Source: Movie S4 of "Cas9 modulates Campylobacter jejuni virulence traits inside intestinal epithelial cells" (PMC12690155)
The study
The authors compare C. jejuni strains that make the CRISPR-associated protein Cas9 with mutants lacking the cas9 gene, and test cell envelope, antibiotic susceptibility, motility and behaviour in human intestinal epithelial cells.

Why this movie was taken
It belongs to a set of four clips recording motility and swimming patterns in liquid, covering wild type and cas9 deletion mutant of two strains, GB11 and NCTC11168. From the order in the text this clip should be the NCTC11168 cas9 deletion mutant; the caption gives only a number and no label is visible in the first and last frames, so the strain is not fully certain. Bacteria were diluted to an OD600 of 0.2-0.4 in 2 ml of cell culture medium pre-heated to 37 °C and filmed immediately on an Olympus phase-contrast fluorescence microscope with a colour camera at x40. No fluorescent marker is described for these clips. Single panel; frame interval, duration and scale are not given.

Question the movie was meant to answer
Do the bacteria of this strain move in liquid medium, and what is their pattern of movement?

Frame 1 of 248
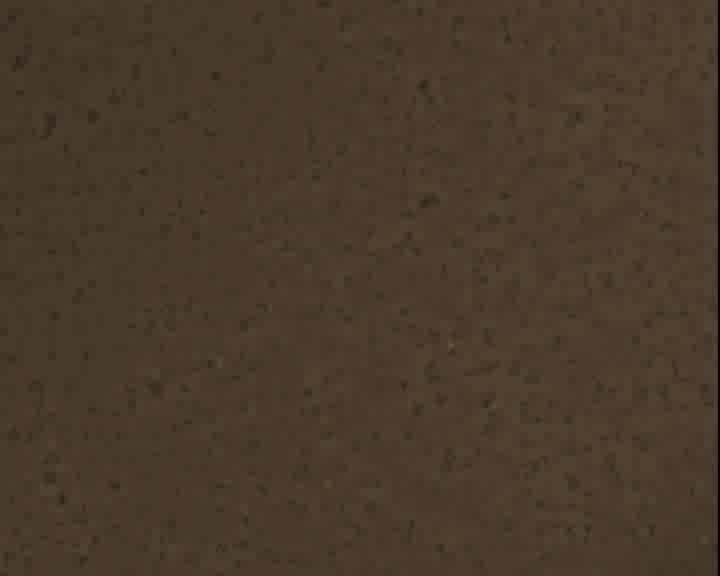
These are Campylobacter jejuni cells suspended in warm culture medium, probably the NCTC11168 mutant lacking cas9. C. jejuni is a thin, spiral gut bacterium that typically carries one flagellum at each pole. From other work, motor-driven filaments, built mainly of the flagellin FlaA, push the cell; the leading one often wraps around the body while the trailing one pushes, in about half of cells in thin broth and nearly all in viscous medium (PMC7332011). When the cell reverses, the wrapped and unwrapped filaments swap roles. Cas9 is an RNA-guided nuclease of the CRISPR defence system and no part of the motor, so any effect of its loss would probably be indirect. An NCTC11168 cas9 mutant has been reported to spread less in soft agar (PMC6109747). The clip asks whether these cells still swim, and how.

At the start, the population is dispersed through the medium, mostly as small dark specks that phase contrast darkens because cytoplasm is denser than medium; coarse compression of this opening frame hides many of them. The larger slanted dark body at the centre is no bacterium: it sits at the same place in the companion clips, so it belongs to the optics. Spiral shape and flagella are not resolved, and telling swimming from Brownian jiggling requires following individual cells.

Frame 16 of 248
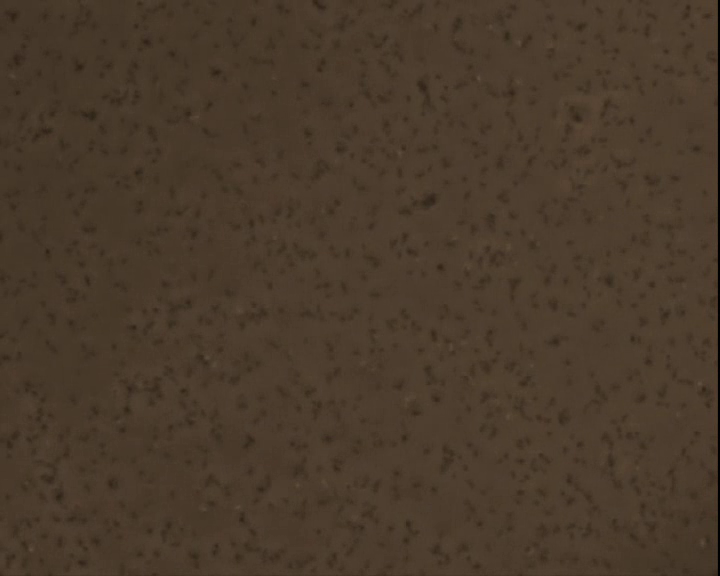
Most of the bacteria, probably the cas9 mutant, only jiggle near where they were, but one cell starts to swim. From about frame 8, right of the centre, it heads steadily toward the ringed body and covers some six body lengths by the end. Its neighbours, in the same medium, typically move by about half a body length in the same time. Flow would carry neighbours along, and thermal motion would not hold one direction for this long, so flagella are the likely drive.

For the rest, groups loosen or tighten and individual specks shift or change outline without a shared direction. Brownian motion does this to cells this small, and weak or frequently reversing flagella could add to it. The ringed body holds position, so it is probably settled on the dish and shows that the stage is steady. The central dark mark belongs to the optics and cannot report on stage or flow. The suspension is now seen to be dense and crowded, which makes a single fast cell easy to overlook.

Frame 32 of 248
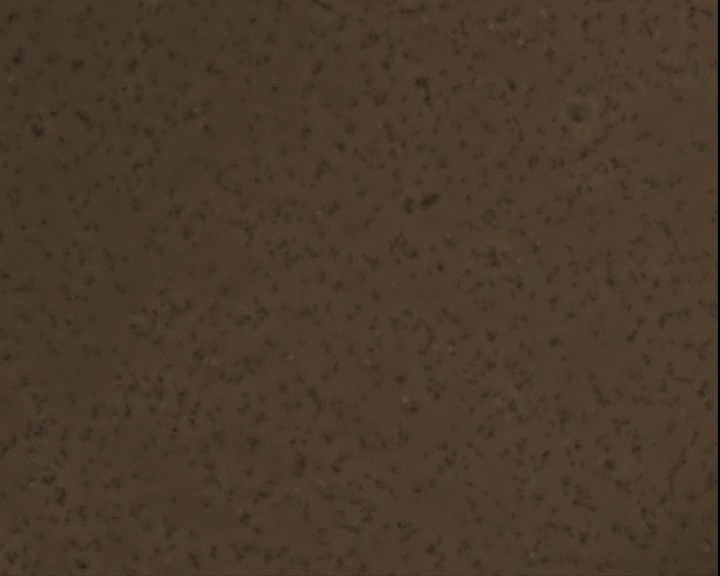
The swimming cell continues toward the ringed body on a nearly straight course and is lost beside it at about frame 27, after about ten more body lengths. That is sustained propulsion, since no neighbour shares the movement. At least one cell of this strain therefore has working flagella.

The other small bacteria keep rearranging, and the changes now add up. Neighbouring frames look alike, but across the whole interval the fine layout of the crowd is different, with a typical displacement of about half a body length. Apart from a common creep far smaller than a cell, these displacements point in no direction, as Brownian diffusion predicts. The ringed body stays where it was, so strong flow or stage movement is not responsible.

Beside the central optical mark, a small dark companion becomes more distinct. It is probably one or two free cells that happen to lie next to the mark in the image, not cells joining a clump.

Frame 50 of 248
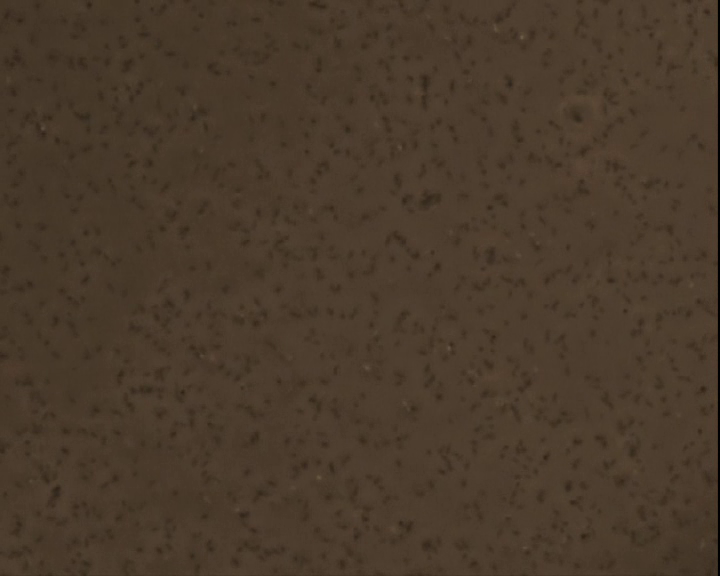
A second bacterium swims, right of the centre, while the crowd around it still only diffuses. Between about frames 33 and 49 it crosses some ten body lengths on a nearly straight path, at roughly two-thirds of a body length per frame, whereas an average neighbour moves about half a body length in total. A persistent run like this needs flagellar thrust; the neighbours' short, undirected steps fit Brownian motion, perhaps with idle or weakly turning flagella.

Above the central optical mark, a long, thin body, several ordinary cell lengths long, turns from leaning to upright while its middle stays in place. It behaves as one object, so it is probably an elongated cell or a short chain of undivided cells; C. jejuni is known to form filaments in broth (PMC4485223). A long body turns slowly by thermal motion, which fits this gradual tilt. The specks beside the mark come and go as free cells pass near it in the image. The ringed body barely changes, as expected of something settled.

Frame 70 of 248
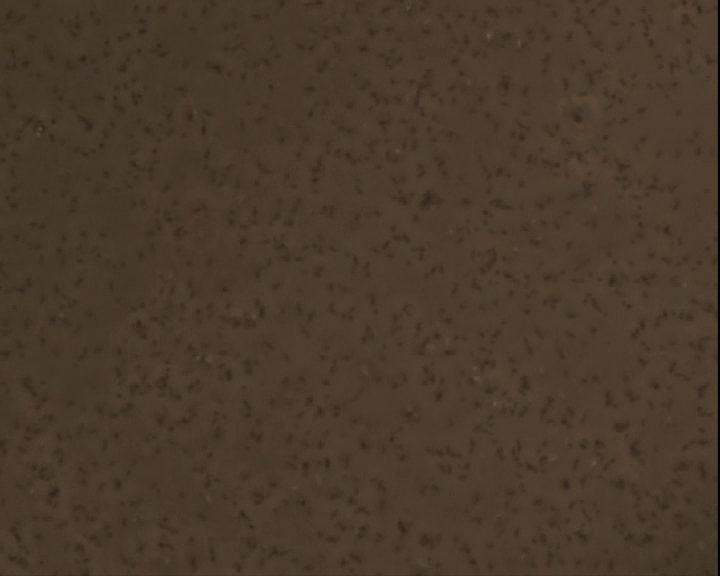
The swimming cell right of the centre changes course and runs on. At about frame 50 it turns by somewhat more than 45 degrees, then covers about seven body lengths on its new heading before it is lost at about frame 63. A turn between two nearly straight legs is what a brief motor switch, or a collision or knock from rotational diffusion, could produce; the frames do not separate these.

The rest of the population keeps diffusing. Between neighbouring frames most groups remain recognisable, and by the end many finer arrangements are new, with a typical displacement of only about half a body length. This gradual loss of pattern without a shared direction is expected of cells moved by thermal motion.

The long body above the central optical mark tilts further from upright by a small angle, still as one piece, while small cells pass around it. That supports one elongated cell or a chain over a loose gathering. The ringed body remains fixed, so the stage is steady.

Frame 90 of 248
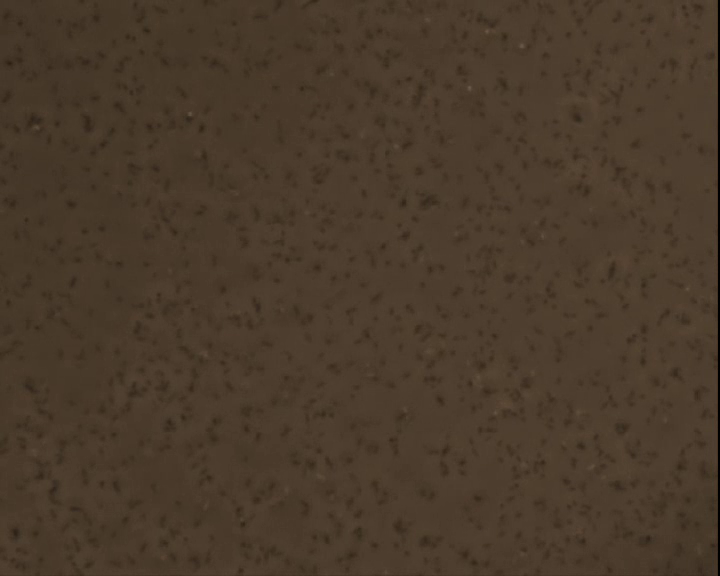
The bacteria again move only locally, and no swimming run stands out from the crowd in this interval. Runs are therefore occasional events, not the behaviour of most cells. The small cells shift by about half a body length over these frames, in all directions, which fits Brownian diffusion; flagella that turn weakly or reverse too often to make headway could contribute but are not needed to explain it. Faint swimmers out of focus, or hidden by the dense crowd, could still be missed.

Toward the left of the field the cells look sparse beside a crowded zone. Most of that comes from dimmer light there, which lowers their contrast; allowing for it, the difference in crowding is slight, so the patch says little about mixing. Within the crowded zone, loose cells regroup in small steps and several end in a tighter knot, probably a chance encounter, as no common approach toward it is visible. The ringed body keeps its site, consistent with attachment or settling.

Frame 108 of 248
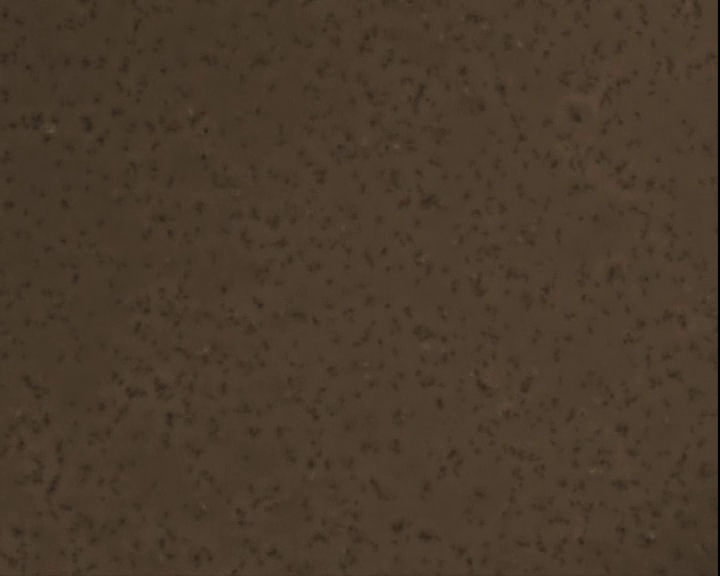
A third bacterium starts a long, straight run while its neighbours go on diffusing. From about frame 97 it comes from the upper middle of the field and passes to the left above the central optical mark, covering about eleven body lengths by the end of the interval. Nothing near it moves the same way, so its own flagella are the likely drive.

Below the centre, one small dark cell or tight pair stays within about its own length, whereas the group beside it rearranges. That need not mean attachment: a freely diffusing cell here typically moves only about half a body length in this time. Firmer evidence of holding comes from a small speck just above it, which wanders by only about a tenth of a body length while its neighbours diffuse, as expected of a cell or particle stuck to a surface. The population is thus mostly loose, drifting cells, with a few pinned bodies and a rare swimmer.

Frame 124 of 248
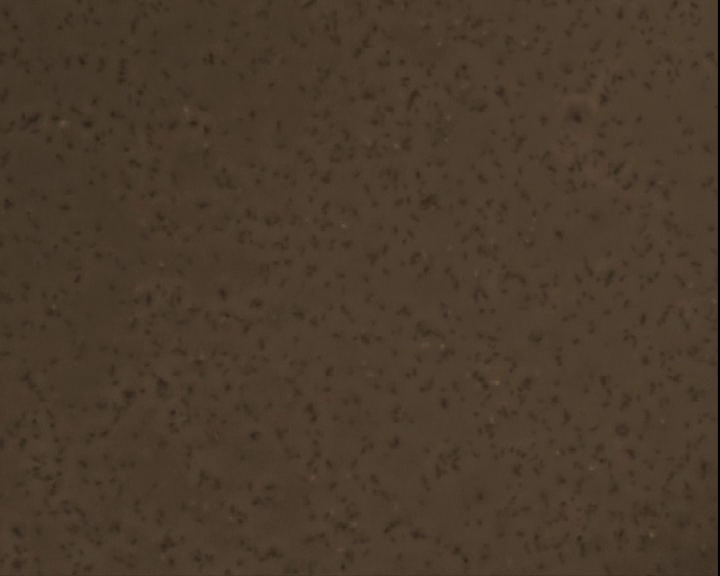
The third swimmer holds its straight course for another ten body lengths or so, moving away to the left of the central optical mark, at roughly two-thirds of a body length per frame. Its whole path so far is by far longer than any cell could diffuse in this time, which makes it the clearest sign yet that some cells of this probable mutant swim with working flagella.

The rest of the population still moves only locally. The small dark cell or pair below the centre again shifts by less than its length, but so do most free cells over so few frames. The slanted rod near it stays distinct at first, then gives way to shorter, separate specks, so it was probably neighbouring cells briefly lined up or a cell that tilted out of focus. At the edge of the crowded zone, an upright pair tilts and then loosens over several frames; such gradual turning and separation fits thermal motion. The ringed body remains fixed, so strong flow is not evident.

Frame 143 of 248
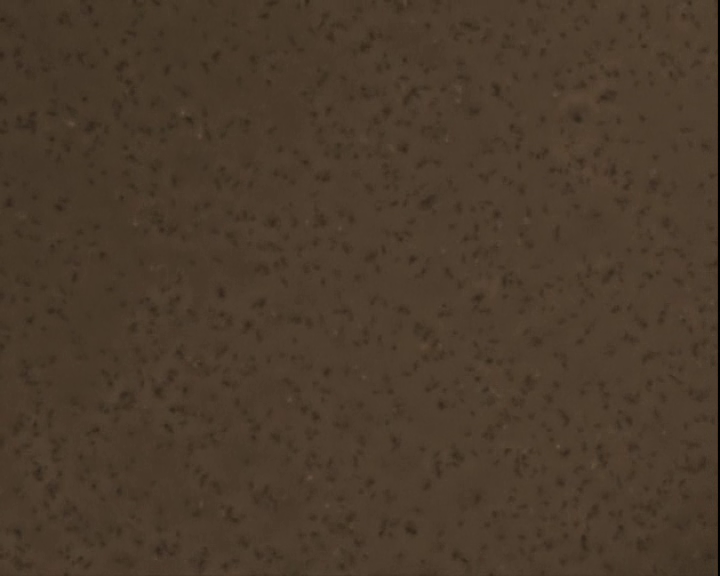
The third swimmer reverses. At about frame 126 it stops left of the central optical mark, then runs back close to its own track for at least six body lengths before it fades from view. Run-and-reverse swimming is expected of a cell with a flagellum at each pole: in other work, reversal swaps which filament wraps and which one pushes (PMC7332011). Neither filament is visible here. Right of the centre, another cell makes a hop of a few body lengths and doubles back, and a third, toward the left, moves off slowly in one direction, so several cells are active at once.

Most bacteria still diffuse. In the lower right part of the field, a small round, ring-like body opens early into separate specks, so it was probably neighbouring cells around a gap that moved apart, and a rounded coccoid cell is unlikely. The small dark cell or pair below the centre moves little, as many free cells do over so few frames.

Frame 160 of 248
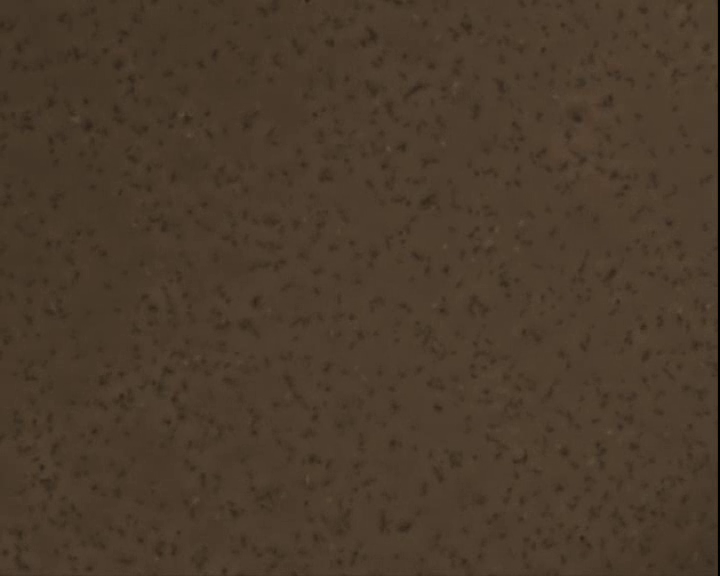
Another bacterium runs upward from the region above the central optical mark, on a gently curved path from about frame 150, covering some six body lengths by the end. The slow mover toward the left also continues a little before it stops standing out. The surrounding cells only diffuse, so swimming again belongs to a very small minority.

Right of the centre, a slanted dark body keeps both its site and its tilt while the specks around it regroup. Free cells this small should turn readily by thermal motion, so this one is probably stuck to the dish or is a heavier clump. The dark group beside the ringed body keeps its site but goes from a slanted bar to a more compact shape, as loosely held cells pivoting or exchanging places would. The dark cell or pair below the centre turns from upright to flat, so it is not held rigidly.

Above the central mark, the long thin body has become a clear slanted rod, about a third of a right angle above horizontal. Its turn was gradual and it stayed whole, as an elongated cell or chain would.

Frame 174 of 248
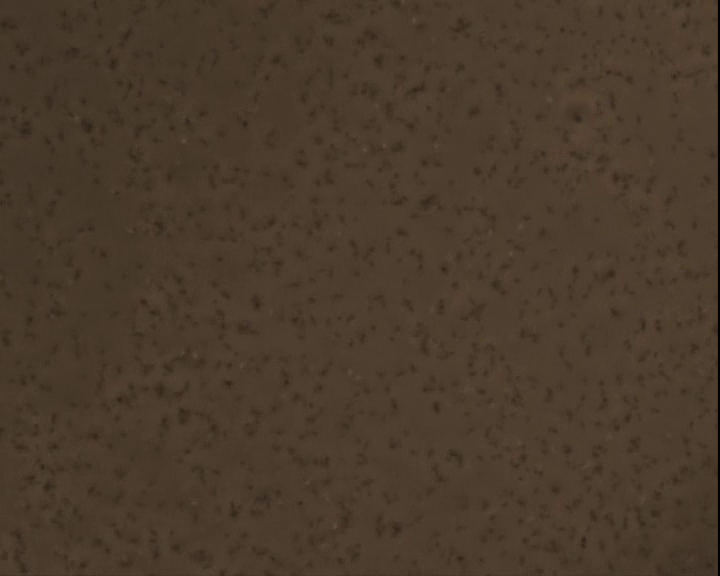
The bacteria are mostly still diffusing in place, and swimming is limited to one or two cells. The cell that was running upward leaves toward the field edge early in the interval. Near the ringed body, another cell probably starts to run after a slow approach, though this path is fainter and harder to separate from passing neighbours.

Some bodies that looked held now show internal movement. Right of the centre, the slanted dark body keeps its site and tilt at first, but by the end it is shorter, more ragged and less tilted. I took its steady tilt to mean it was stuck or a heavy clump; a loosely held group, or a body tethered at one point and able to pivot, now fits better. To its left, a small arch of cells persists through most of the interval, then collapses late into a slanted, branched knot on the same spot, as cells turning or sliding together by thermal motion could do.

The long body above the central optical mark stays whole at nearly the same low tilt. The dark cell or pair below the centre turns upright again, consistent with a free or loosely held cell.

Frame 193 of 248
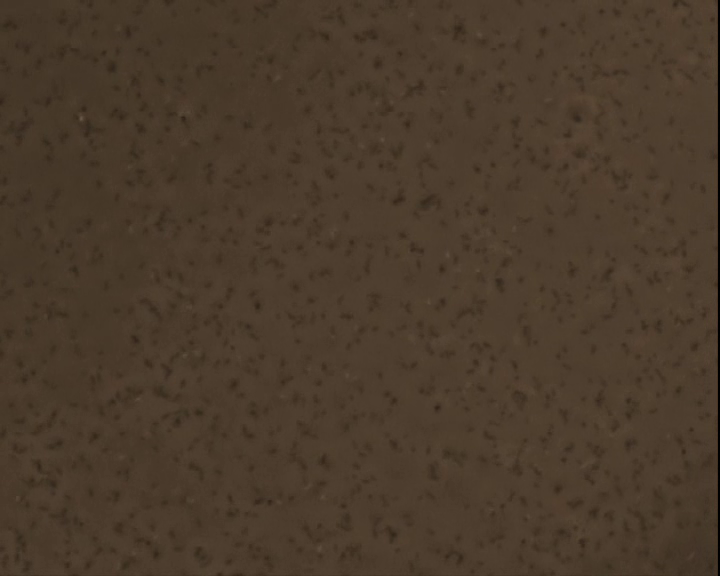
The bacteria still rearrange by short, undirected steps, with one or two probable swimmers among them. The cell near the ringed body moves past it and away for about seven body lengths before it is lost, and from about frame 186 another begins to run nearby. Both tracks are faint, so these two are less certain than the earlier runs.

In the crowd, small structures form as readily as they disappear. In the lower right part of the field, scattered specks give way to a dark arch and, by the end, a small ring-like body. Cells gathering around a gap, or one curved cell turning into view, could produce this. The ring-like body that vanished earlier came apart into cells, so the first reading is favoured, and a stress-induced coccoid cell is a weaker explanation.

The ragged body right of the centre becomes flatter and fainter, supporting loose association. A dark speck again lies beside the central optical mark, which is a free cell passing near it in the image and not an association.

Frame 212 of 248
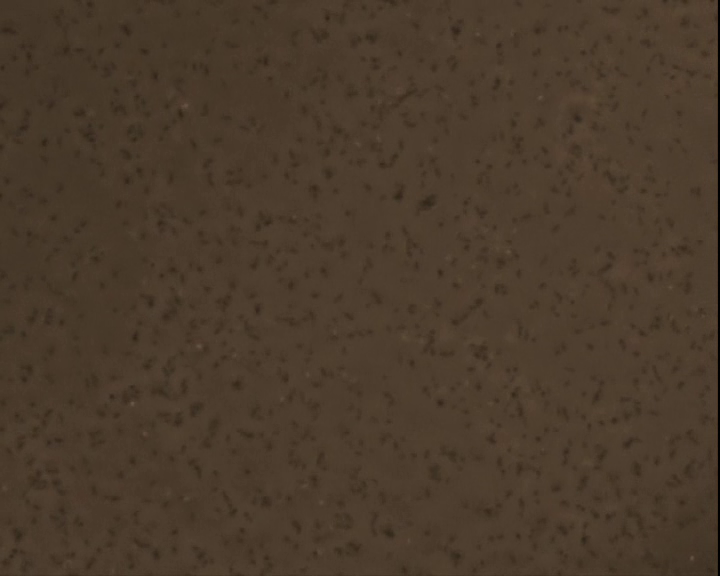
The probable swimmer beyond the ringed body runs on toward the nearest field edge for about seven body lengths and is lost there at about frame 208. It is faint, but it keeps one direction while the cells around it do not, so flagellar propulsion is probable.

The other bacteria rearrange by small steps, and the ring-like body reported last time now comes apart. It breaks into upright specks early in the interval and its outline is soon lost, so it was probably neighbouring cells briefly arranged around a gap, though a curved cell turning out of view is still possible. Between the centre and the right of the field, separate specks draw into a slanted row while others below gather into a tighter knot, with no common approach to either. Thermal motion could produce all of this.

The long body above the central optical mark tilts up again, still as one piece, so its turning goes both ways, as thermal rotation predicts. The dark cell or pair below the centre stays within about its own length, which free diffusion also allows.

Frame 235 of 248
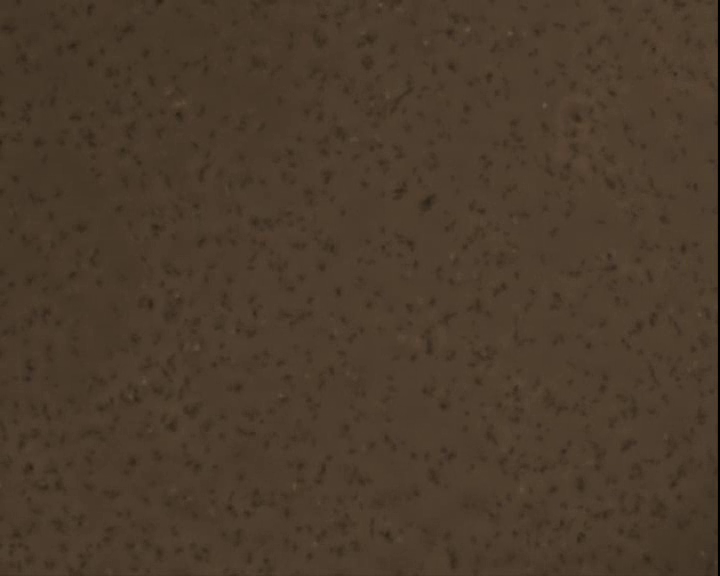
One more bacterium swims clearly, on the left of the field. From about frame 218 it runs up the field for some seven body lengths over about fourteen frames, then veers to the side and fades near the end. Its pace, about half a body length per frame, is slower than that of the fastest earlier swimmers, but neighbours typically diffuse less than one body length in the whole interval.

Elsewhere the cells rearrange locally. The slanted row formed in the last interval holds at first, then breaks into separate specks about midway. The knot below it stays in place but loosens into an open, branched outline. Their gradual loss without a shared direction fits thermal motion.

Above the central optical mark, the long slanted body remains recognisable throughout while nearby specks change. It has kept one thin outline as it turned, so it is probably a long cell or a chain of undivided cells and not a chance alignment. The dark cell or pair below the centre shows only small shifts, and the ringed body is fixed.

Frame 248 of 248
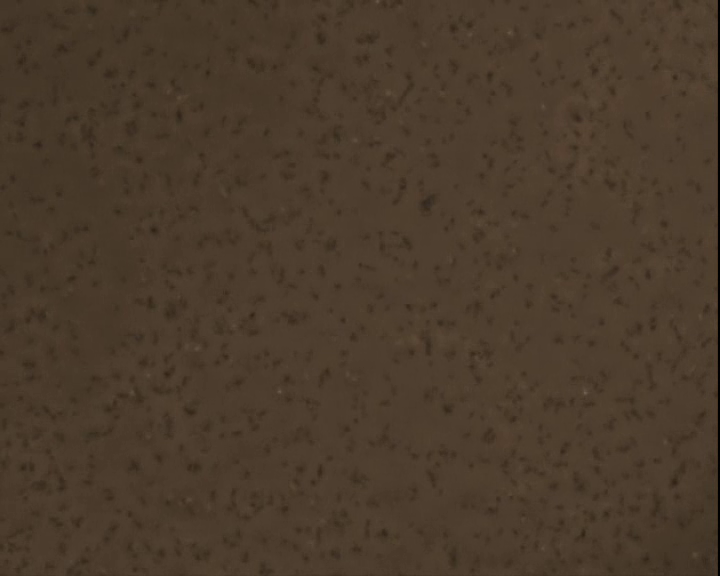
The bacteria finish the clip as they have behaved throughout: nearly all diffuse by short, undirected steps while a rare cell swims. Right of the dark cell or pair below the centre, one cell runs for about six body lengths through these last frames, while its neighbours move by well under one. Near it, scattered specks form a short row, and the branched knot above stays open. Thermal jostling explains both.

The long body above the central optical mark turns steeper and keeps its thin outline, so a single elongated cell or chain remains more likely than a loose row. The dark cell or pair below the centre has by now wandered more than its own length since it was first noted, so it was not attached. The ringed body has not moved, while the free cells together have crept sideways by about one body length over the clip, a drift too slow to mimic swimming.

This probable cas9 mutant can therefore swim, in straight or gently curved runs with an occasional turn or reversal, but very few cells do so here. This clip alone cannot link that rarity to loss of Cas9.

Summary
*C. jejuni* normally swims with one flagellum at each pole; the leading filament can wrap around the body while the trailing one pushes, and they swap roles at reversals (PMC7332011). Neither flagella nor helical shape is resolved here. Times are frame numbers, because no interval is given.

About a thousand bacteria, probably the NCTC11168 *cas9* mutant, are in view; compression hides many at frame 1. Nearly all diffuse: mean squared displacement grows in proportion to time, and a typical cell needs about 64 distinct frames to move one body length. All free cells also creep sideways together by about one body length over the clip, while a ringed body stays fixed. Against this background, eight clear and two fainter runs appear, at about half to two-thirds of a body length per frame or more. The clearest are at frames 8–27, 33–63 (with a turn near frame 50), 97–137 (with a reversal near frame 126) and 218–232. The dark body at the centre is in the optics, since it sits at the same place in all four clips. A small dark cell below the centre only diffuses slowly. Rows, knots and rings form and dissolve by chance.

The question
Yes, some bacteria of this strain swim in liquid, but very few. Swimmers make straight or gently curved runs of roughly five to more than twenty body lengths, with an occasional turn or reversal, while their neighbours show only Brownian motion. The count is a lower limit, because crowding and focus hide swimmers. In the companion clips 1 and 2, about a fifth to a quarter of tracked cells moved fast; in clip 3 about 0.4% did, and here about 0.1%. If the clips follow the text order, clips 1 and 2 are GB11 and clip 3 is wild-type NCTC11168. Most of the contrast would then lie between strains or cultures and not follow *cas9*. A further fall from clip 3 to this clip is possible, and an NCTC11168 *cas9* mutant spread less in soft agar elsewhere (PMC6109747). One clip each, with about twice as many cells detected here as in clip 3 and the labels uncertain, cannot attribute it to Cas9.

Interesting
1. One cell runs straight for over twenty body lengths, stops near frame 126 and returns close to its own track. This is probably a flagellar reversal, with high confidence that it is active swimming and moderate confidence in the mechanism. Labelled flagellin and fast imaging would show whether the filaments swap roles; a *cheY* mutant should lose directional switching.

2. Swimming is rare although the cells share one medium. Most may lack flagella, have switched flagellar genes off by phase variation, or be de-energised after handling. Confidence in the cause is low. Flagellar staining and sequencing of flagellar genes, in replicate wild-type, mutant and complemented cultures at equal density, would separate these.

3. A thin body several cell lengths long, above the central mark, turns slowly from upright to nearly flat and back (about frames 20–248). It is probably a filamentous cell or undivided chain, as *C. jejuni* forms filaments in broth (PMC4485223), though a fibre is possible. Confidence is moderate. A membrane and DNA stain at ×100 would show septa and nucleoids.

